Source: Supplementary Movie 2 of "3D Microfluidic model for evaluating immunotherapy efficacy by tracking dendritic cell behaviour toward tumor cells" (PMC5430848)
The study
The authors build a microfluidic chip linking an immune compartment to collagen-filled tumor compartments, and film how human monocyte-derived dendritic cells generated with interferon-α and GM-CSF (IFN-DCs) behave near SW620 colorectal cancer cells, either untreated (NT) or pre-treated for 48 h with romidepsin plus interferon-α2b (RI).

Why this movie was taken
It is the RI-side recording of the competition set-up, in which NT and RI cancer cells occupy opposite tumor-chambers of one chip; the NT side is in a separate movie. Brightfield, no fluorescent staining; Juli Smart microscope, 4× magnification, in an incubator. Left: immune-chamber, loaded with floating IFN-DCs. Middle: parallel narrow connecting-channels (12 µm wide, 10 µm high, 200 µm long). Right, labelled "3D-RI SW620": tumor-chamber with RI-treated SW620 cells in type I collagen. The printed clock runs from 0 to 72 h; the paper gives one image every 2 min. No scale bar.

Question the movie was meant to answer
How do the IFN-DCs and the RI-treated cancer cells behave over 72 h, and does the distribution of cells among the three regions change?

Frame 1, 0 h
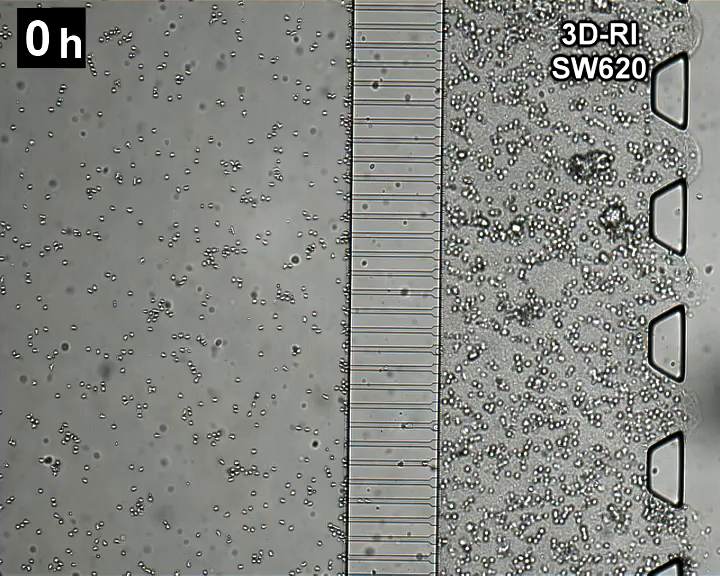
Two cell populations share this chip but are still apart: human IFN-DCs float in the immune-chamber, and RI-treated SW620 cells sit in collagen beyond the connecting-channels. Dendritic cells sample tissue, engulf dying cells and present their antigens to T cells. To reach this tumor, they must sense a cue, polarize and crawl through passages close to their own width, then through collagen. In other work, adding interferon-α to romidepsin, a histone deacetylase inhibitor, raised release of the danger signal HMGB1 from SW620 cells, whereas surface calreticulin and stronger uptake by IFN-DCs needed azacitidine as well (PMC5041985). So these cells may attract DCs without being fully primed for engulfment. The movie tests whether IFN-DCs infiltrate this tumor and how the cancer cells fare; the competing NT tumor is out of view.

At 0 h, the IFN-DCs are scattered as small, compact single cells and loose groups. Some already lie along the channel entrances, which could reflect loading flow as easily as attraction. The channels are almost empty, except that one already holds an elongated body with a round, refractile cell in its tumor-side mouth, probably pushed in during loading. The SW620 cells are dense, round and refractile, mostly single and without visible spreading, as expected just after embedding. A few form dark clumps, probably seeded aggregates, possibly including dying cells; without a death marker, brightfield cannot tell viability.

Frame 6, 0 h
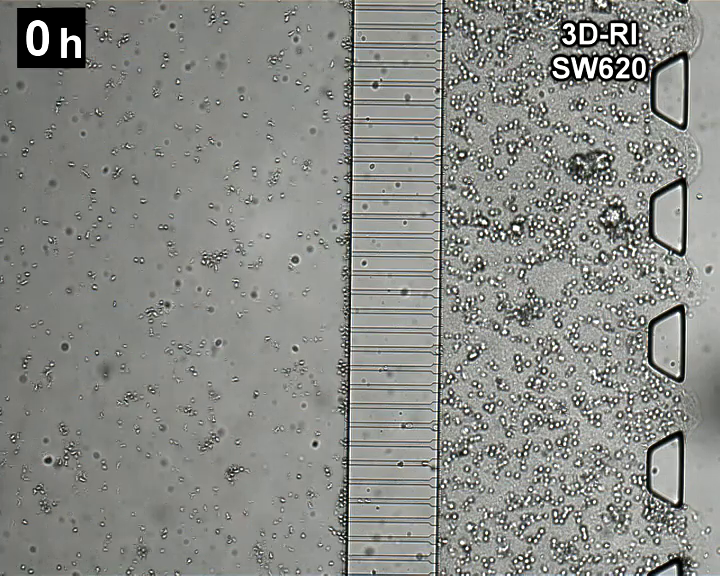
The IFN-DCs are still shifting and settling in the first ten minutes or so, and they touch and regroup as they move. Most single cells change position between the first frames, more than they do later. Several look faint, doubled or streaked, which blended frames produce when cells move, so this is not evidence of attachment and flattening. Cells caught at rest are still compact and refractile, as expected for DCs that have only just been loaded. Active crawling, settling and residual flow could each contribute.

They have also rearranged locally: some loose groups are now tighter clusters, while many cells remain single. Chance contact followed by cell-cell adhesion probably explains this; in other dendritic cells such adhesion often involves LFA-1 and ICAM-1. No net shift toward the tumor is evident: DCs still line the channel entrances and no traffic fills the passages. The SW620 cells stay round and in place, held by collagen, so the early response is confined to the immune side.

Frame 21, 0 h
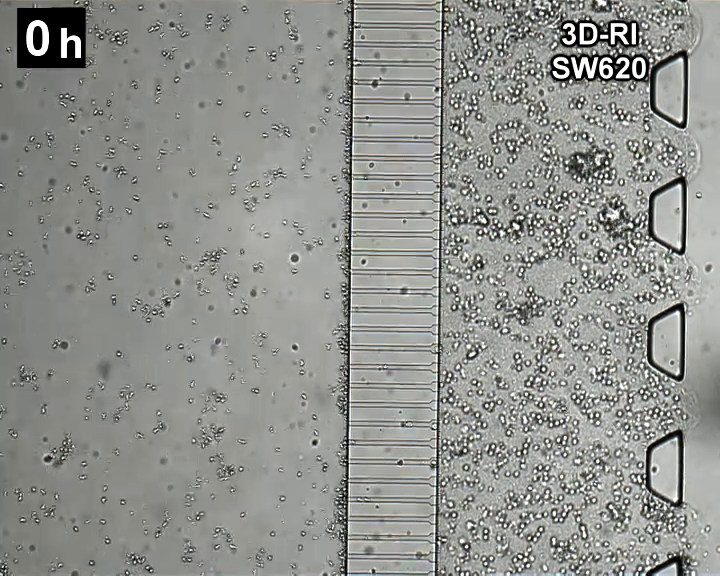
The IFN-DCs are now both regrouping and collecting against the tumor-facing wall. The layer of cells at the channel entrances becomes somewhat thicker and more continuous, especially along its lower half, while parts of the chamber just behind it hold fewer cells. This is the first hint of a net shift toward the RI tumor. Chemokines or danger signals from the treated cells could be guiding it, but residual flow through the channels, or random movers trapped at a barrier, would look the same.

Away from the wall, neighbouring cells move in different directions and clusters persist while gaining and losing members. This argues against uniform flow as the only cause and suggests reversible adhesion between motile cells.

Many DCs are still compact and refractile, although irregular outlines are becoming more common, as expected while cells begin to polarize. Neither steady channel traffic nor DC entry into the collagen is evident, and the SW620 cells remain round and in place.

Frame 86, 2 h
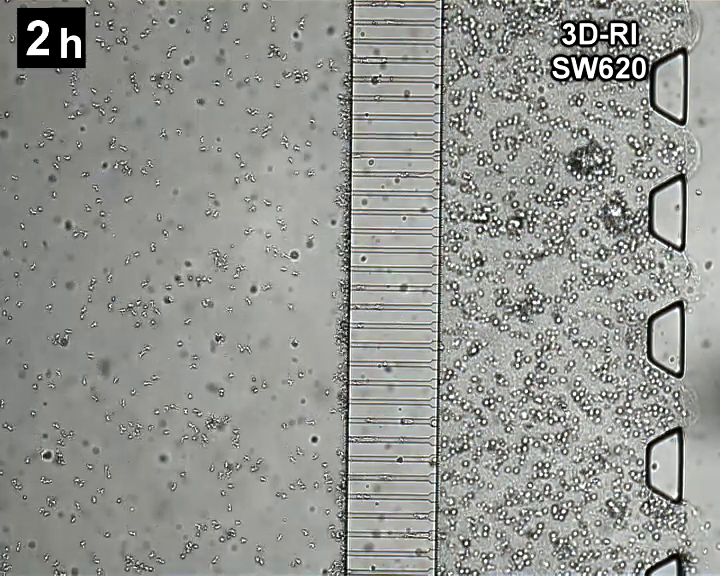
IFN-DCs have begun to cross the connecting-channels, and the first of them reaches the RI tumor. By 2 h, elongated cells or short files of cells lie inside several passages, and one cell can be followed from entrance to exit. It covers the 200 µm in about an hour and a half, roughly 2 µm per minute, squeezes out of the funnel and then shifts some 60 µm into the collagen. It probably moves by actomyosin-driven crawling; in other work, myosin II keeps mature dendritic cells fast in tight channels (PMC6474329). Cues from the treated cells may guide it. Residual flow could still help, and the unseen NT side is needed to show any preference.

In the immune-chamber, the large DC groups progressively loosen, and more cells become elongated or irregular with sharp outlines, which supports polarization and crawling. Neighbours point in different directions, so most cells are probably still searching rather than following one strong gradient. The layer at the channel entrances persists as a pool of potential entrants.

The SW620 cells stay round and in place, apart from small changes within one clump.

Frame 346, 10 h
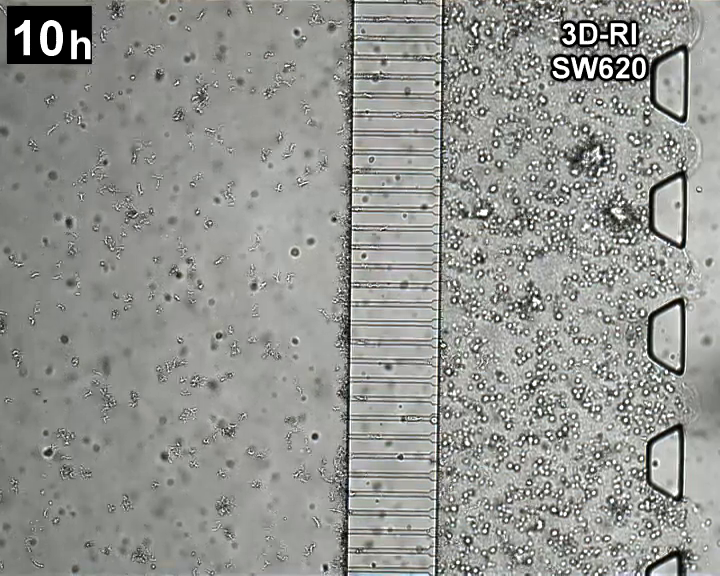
The IFN-DCs are now infiltrating the RI tumor a few at a time, while most of the population still searches the immune-chamber. Channel entry builds: about four in ten passages hold cells at 2 h, but about seven in ten do at 10 h. Many entrants cross in an hour or two; others hesitate just inside, back out, or even return from the tumor end. So the bias toward the tumor is real but not absolute, as expected for exploring cells with a weak or noisy guidance cue.

From about 6 h, low-contrast, curled or elongated bodies that look like DCs lie among the round SW620 cells near the exits. Around 9-10 h one such group can be followed out of a funnel and spreading into the collagen, so these are arrivals rather than cancer-cell debris.

In the immune-chamber, DCs are elongated or curved and keep rearranging: groups form and disperse in different places, and by 9-10 h several are larger and tighter. Reversible adhesion between motile cells probably explains this.

Most SW620 cells stay round and in place. A few of their clumps look more compact with brighter centers, possibly through cancer-cell adhesion or dying cells rounding up, although a slight focus change could contribute.

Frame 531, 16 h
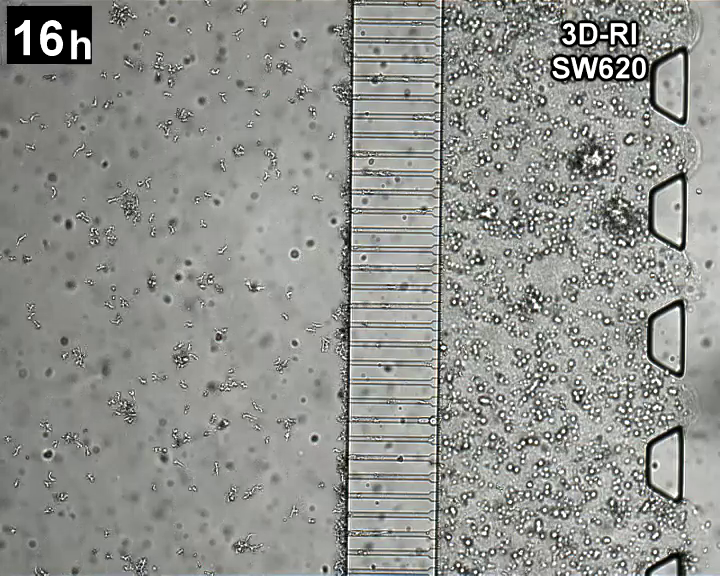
The IFN-DCs keep alternating between crawling and clustering, and traffic in the connecting-channels grows. By 16 h nearly nine in ten passages hold elongated cells or granular contents. Some DCs cross within an hour or two, whereas others rock back and forth for hours, and a few travel back from the tumor side. This fits searching cells that find the openings individually and then differ in how firmly they commit. One channel is a special case: its elongated body was there at the start and has crept toward the round cell lodged in the tumor-side mouth. It is more likely material pushed in during loading than a stalled DC.

In the collagen, DC-like curled bodies remain near the exits in small numbers, mostly within the first rows of cancer cells.

The DCs along the entrances gather into denser, patchy clumps, while the chamber just behind looks somewhat sparser. This supports modest net recruitment. Some groups gain members and persist for hours, whereas others disperse, so adhesion is dynamic but not always brief.

Most SW620 cells remain round and in place, with no obvious growth or mass breakdown. The two largest clumps persist with broader, granular margins by 16 h, possibly from cell debris or arriving DCs; brightfield cannot distinguish these.

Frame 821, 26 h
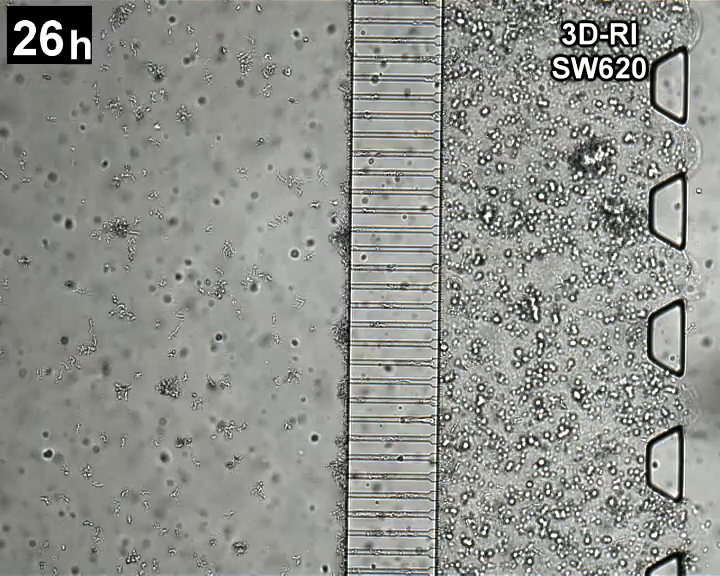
The IFN-DCs at the channel entrances are now building discrete mounds while the passages behind them fill. By about 21 h the patchy layer has thickened into several dense heaps that bulge back into the immune-chamber, and these persist to 26 h. Occupancy climbs until nearly every passage holds elongated or granular cells by 25-26 h, the fullest so far, and these cells shift position more than before. Recruitment therefore probably outpaces passage through openings that take cells in single file, with DC-DC adhesion holding the queue.

Behind the wall, group stability varies: one cluster compacts and lasts all ten hours, while a nearby group stretches out and breaks up by about 23 h. So some contacts are durable while many DCs remain mobile.

In the collagen, curled, elongated DC-like bodies become more frequent near the exits, which supports continuing infiltration. A third granular patch also spreads around a small SW620 clump nearer the channels from about 21 h; arriving DCs or cancer-cell debris could each explain it. More SW620 cells look paired or grouped, through adhesion or limited division, but most stay in place.

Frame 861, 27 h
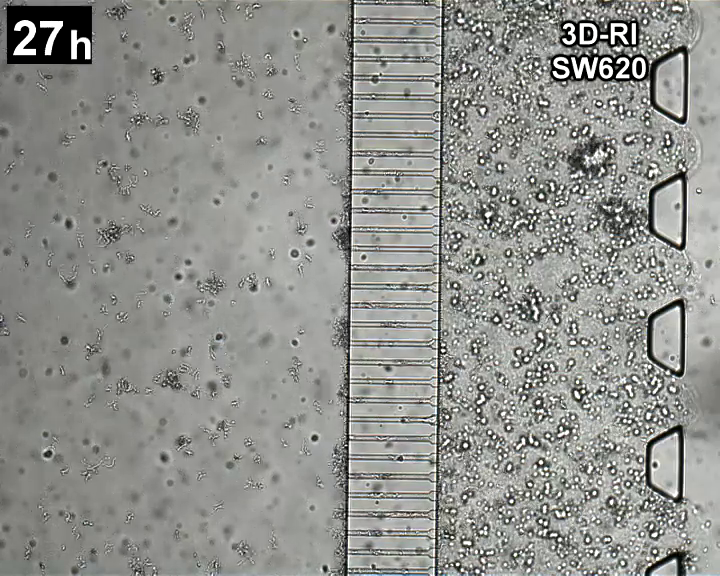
The IFN-DC clusters behave as meeting points with constant turnover. In just over an hour, a loose gathering in mid-chamber draws together into a tighter cluster, while the dense cluster below it loosens, takes on or touches neighbouring cells, and partly compacts again. A third cluster keeps its place as cells at its edge change position and extend outward. A lasting cluster therefore need not keep the same members: adhesion probably holds a core while motile cells join and leave, though individual cells cannot be followed with certainty.

Several round bodies among them stay fixed while elongated DCs turn and shift in different directions. This favours active crawling over flow and shows no common drift toward the tumor.

The mounds at the channel entrances persist without clear growth, and channel occupancy shows no surge. Most SW620 cells stay in place; the small clump nearer the channels looks less bright and more granular, which could reflect contact with arriving DCs, fragmentation or slight refocusing.

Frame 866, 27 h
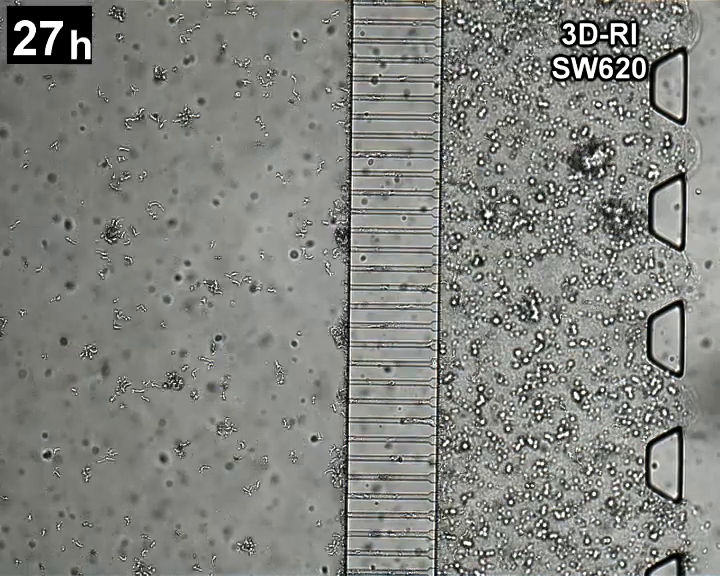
The IFN-DCs keep exchanging partners while their larger clusters hold, so the turnover described earlier continues. Within this short interval, one loose lower-chamber gathering rounds up into a compact cluster. A branched group further down separates into smaller pieces, and an open group higher up thins out, with single curved cells nearby. The large dense clusters stay where they were. These opposite outcomes in neighbouring groups fit local, reversible DC-DC adhesion and self-driven crawling better than flow or one chamber-wide gradient.

At the channel entrances the mounds persist, but a loose scatter of single DCs spreads out just behind the upper one, where only a few lay before. They may be leaving the heap or arriving at it; the view also jumps and refocuses slightly here, so a brief disturbance could have freed them. Inside the channels, the elongated body near the tumor end of one passage changes outline but stays there, with no visible exit into the collagen.

The SW620 cells and their granular clumps hardly change. The small clump nearer the channels still has a bright core, so its earlier dimming was probably slight refocusing and is weak evidence for fragmentation.

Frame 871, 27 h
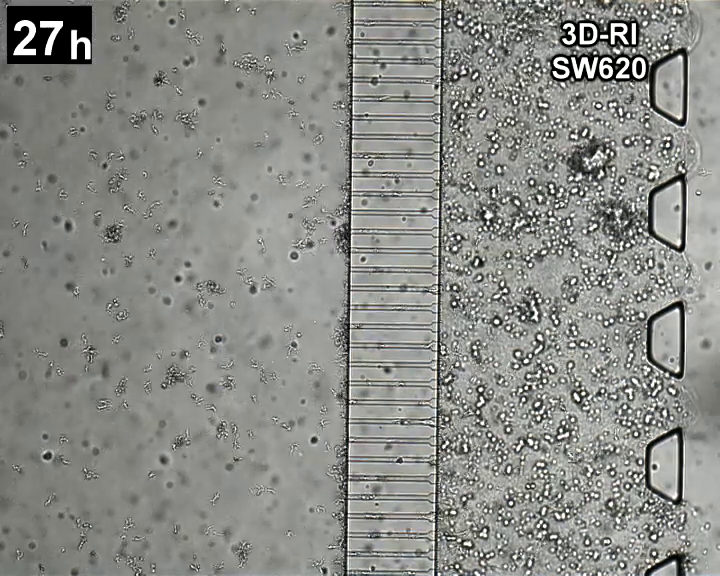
The IFN-DCs are now loosening more than they are gathering, and this reaches the queue at the channel entrances. The dense lower-chamber cluster loses its compact outline and the strand of cells linking it to a neighbouring group breaks up, leaving more short, bent single cells around it. One upper-chamber group instead draws closer together, so adhesion remains local and reversible rather than failing everywhere.

Along the wall, the middle mound flattens progressively while the darkest mound above it persists with several loose DCs nearby. More separate cells also lie behind parts of the wall, so some DCs have probably crawled back into the chamber; others may have entered passages, but channel occupancy does not visibly rise. Slightly softer DC contrast may exaggerate the loosening. My earlier picture of mounds as a lasting queue therefore needs qualifying: at least one can shrink quickly.

The SW620 cells and their clumps stay essentially unchanged.

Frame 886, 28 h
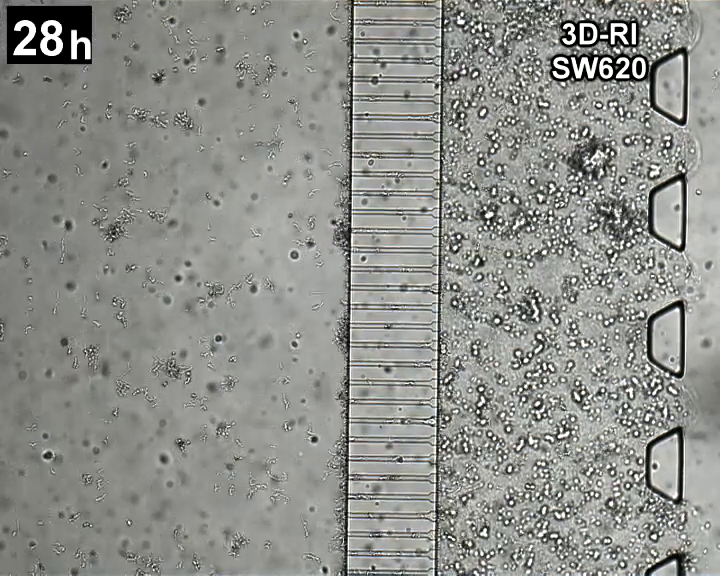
The IFN-DC queue at the channel entrances is rebuilding: the middle mound that had flattened bulges back into the immune-chamber within the hour, and a smaller heap thickens below it. Meanwhile, the loose group just behind the upper mound thins to a few cells. Some of those DCs probably joined the wall layer, though their paths cannot be followed with certainty. The last note's flattening was therefore a reversible fluctuation, as expected if DCs keep joining and leaving the wall.

Farther back, a dense upper-chamber cluster gathers arms of elongated cells around a fixed core. The lower cluster first compacts, then loosens at its edge into short strands, while the gathering between them rounds up, stretches and partly breaks apart. Local adhesion competing with active crawling still explains this best; a shared chemokine source remains possible.

Most passages remain occupied without a further rise, and the SW620 cells and their clumps stay essentially unchanged. The renewed queue therefore adds to the pool of potential entrants but brings no visible extra arrival in the collagen over this short time.

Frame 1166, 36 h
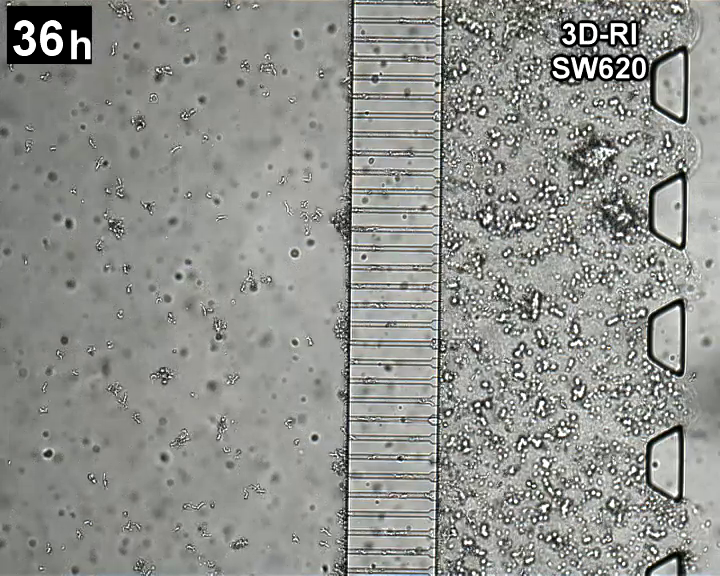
The immune-chamber is now losing IFN-DCs while DC-like cells crowd just past the channel exits, the clearest net shift in cell distribution so far. The open floor becomes sparser, mostly between 28 and about 31-33 h: the large lower cluster shrinks to a small rosette, the upper one keeps only a compact core, and fewer single cells lie between them. Clustering alone would enlarge some groups, so DCs have probably left this area, although some may have gone toward the unseen NT side. The wall mounds persist without growing, so they do not account for the loss.

Nearly all passages stay occupied, but many of their cells now rock in place or sit near the tumor end instead of crossing cleanly, so the channels look congested.

In the collagen, curled and elongated bodies are numerous beside the exits by about 31 h. Frame-to-frame change there is more than twice that deep in the gel. Crawling arrivals explain this better than cancer-cell debris, which would not concentrate at the exits. The largest clumps gain brighter, angular cores, and more cancer cells look paired or chained, through adhesion, DC contact or limited division.

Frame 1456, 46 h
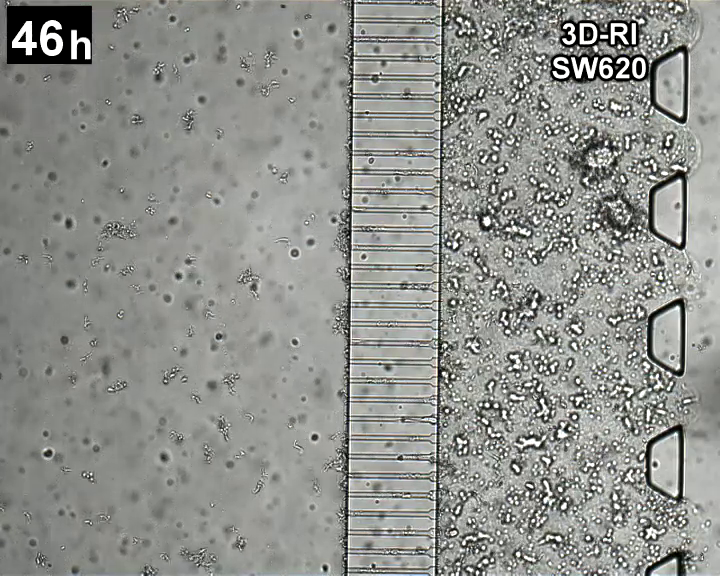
Both sides of the encounter now change in the gel: SW620 cells are merging into multicellular groups, and IFN-DCs keep spreading inward from the channel exits. Over the ten hours, neighbouring cancer cells gradually join into brighter, smoother chains and branched clusters, one of which forms midway down the gel. Cell-cell adhesion, probably with some division, would explain this, so part of the RI population apparently stays viable and cohesive. Collagen pulled in by the cells could also draw them together. The two largest clumps round up into bright cores ringed by granular material, which could be DCs surrounding them or shed debris.

Dark, irregular bodies persist at several exits, and the zone of strong local movement widens from the exits toward the middle of the gel by about 40 h. That inward spread fits infiltrating DCs, although movement of the joining cancer cells adds to it.

The immune-chamber stays sparse and its small clusters keep regrouping. The prominent upper wall mound flattens by about 40 h into a thinner layer, so the queue is partly dispersing, into passages or back into the chamber. Most passages remain occupied, but their cells move less, and more of them stay at one spot.

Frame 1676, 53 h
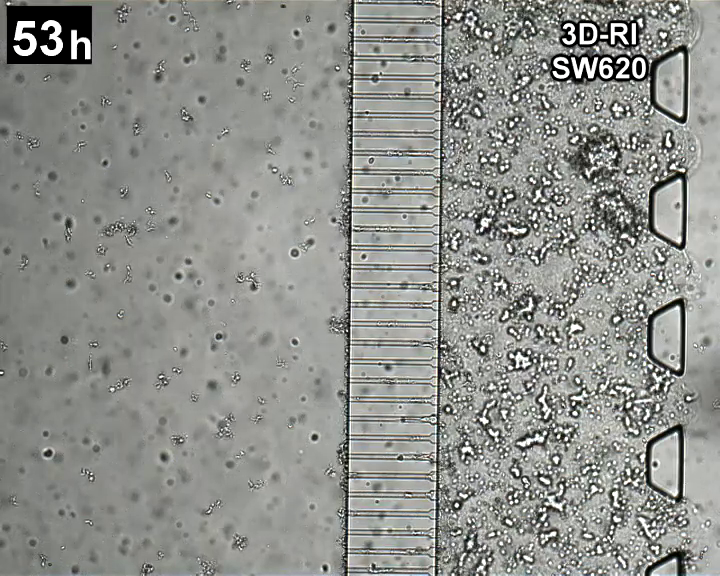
The RI-treated SW620 cells keep assembling into cohesive groups, while the supply of IFN-DCs from the immune-chamber is tailing off. Midway down the gel, separate bright bodies draw into one compact, lobed cluster by about 50 h. Another gathering builds near the posts on the far side from about 49 h, and chains elsewhere persist with changed shapes. Cell-cell adhesion and local pulling on collagen probably bring neighbours together; division may contribute, but no mitosis can be resolved.

The two largest clumps behave differently. Their granular margins broaden, the lower one stretches, and their bright cores become more broken up. DCs working around and into them, or cancer cells fragmenting, would fit, so last note's rounding up was temporary.

Small irregular bodies remain just past several exits without clear accumulation, perhaps because DCs disperse into the gel. The immune-chamber stays sparse with smaller groups, and the wall layer thins, though the middle mound persists in reduced form. About three quarters of the passages still hold something, yet movement inside them is well below its peak at about 25 h. Many of these are cells stalled in place, so they are not a stream of new arrivals.

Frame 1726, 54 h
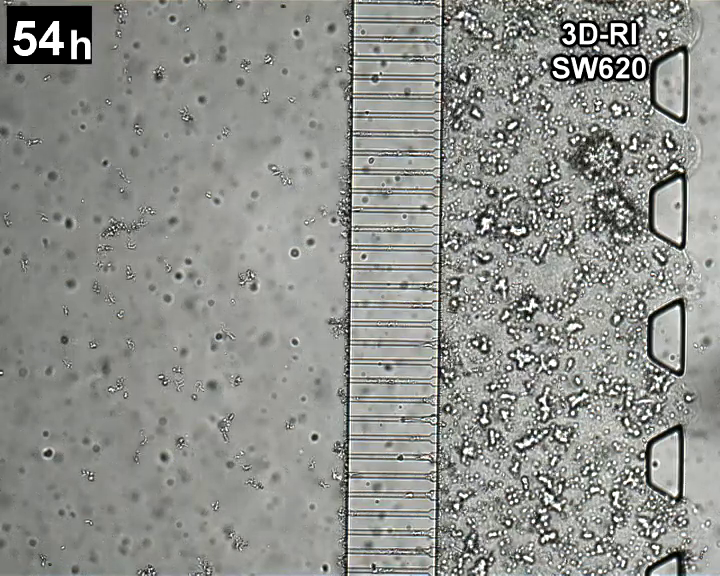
The SW620 groups keep reshaping slowly while remaining joined, so their assembly is now more remodelling than growth. Over about an hour, the bright chain nearest the two large clumps shortens into a more compact body, whereas the lobed cluster midway down the gel gradually becomes less compact. These opposite changes among neighbours, most of which hold their places, fit local shifts in cell-cell adhesion and contraction better than gel-wide collapse. DCs pushing among the cancer cells could contribute, but cannot be identified.

The two largest clumps keep broad granular margins around broken bright cores, with no abrupt disintegration. Any killing or fragmentation here is therefore gradual, or not resolvable in brightfield.

The remaining IFN-DCs are still motile: one mid-chamber group rounds up, a lower one stretches into a strand, and another separates into loose cells. Their lower number therefore does not reflect a general loss of activity. The middle wall mound persists, and neither channel occupancy nor accumulation at the exits clearly rises.

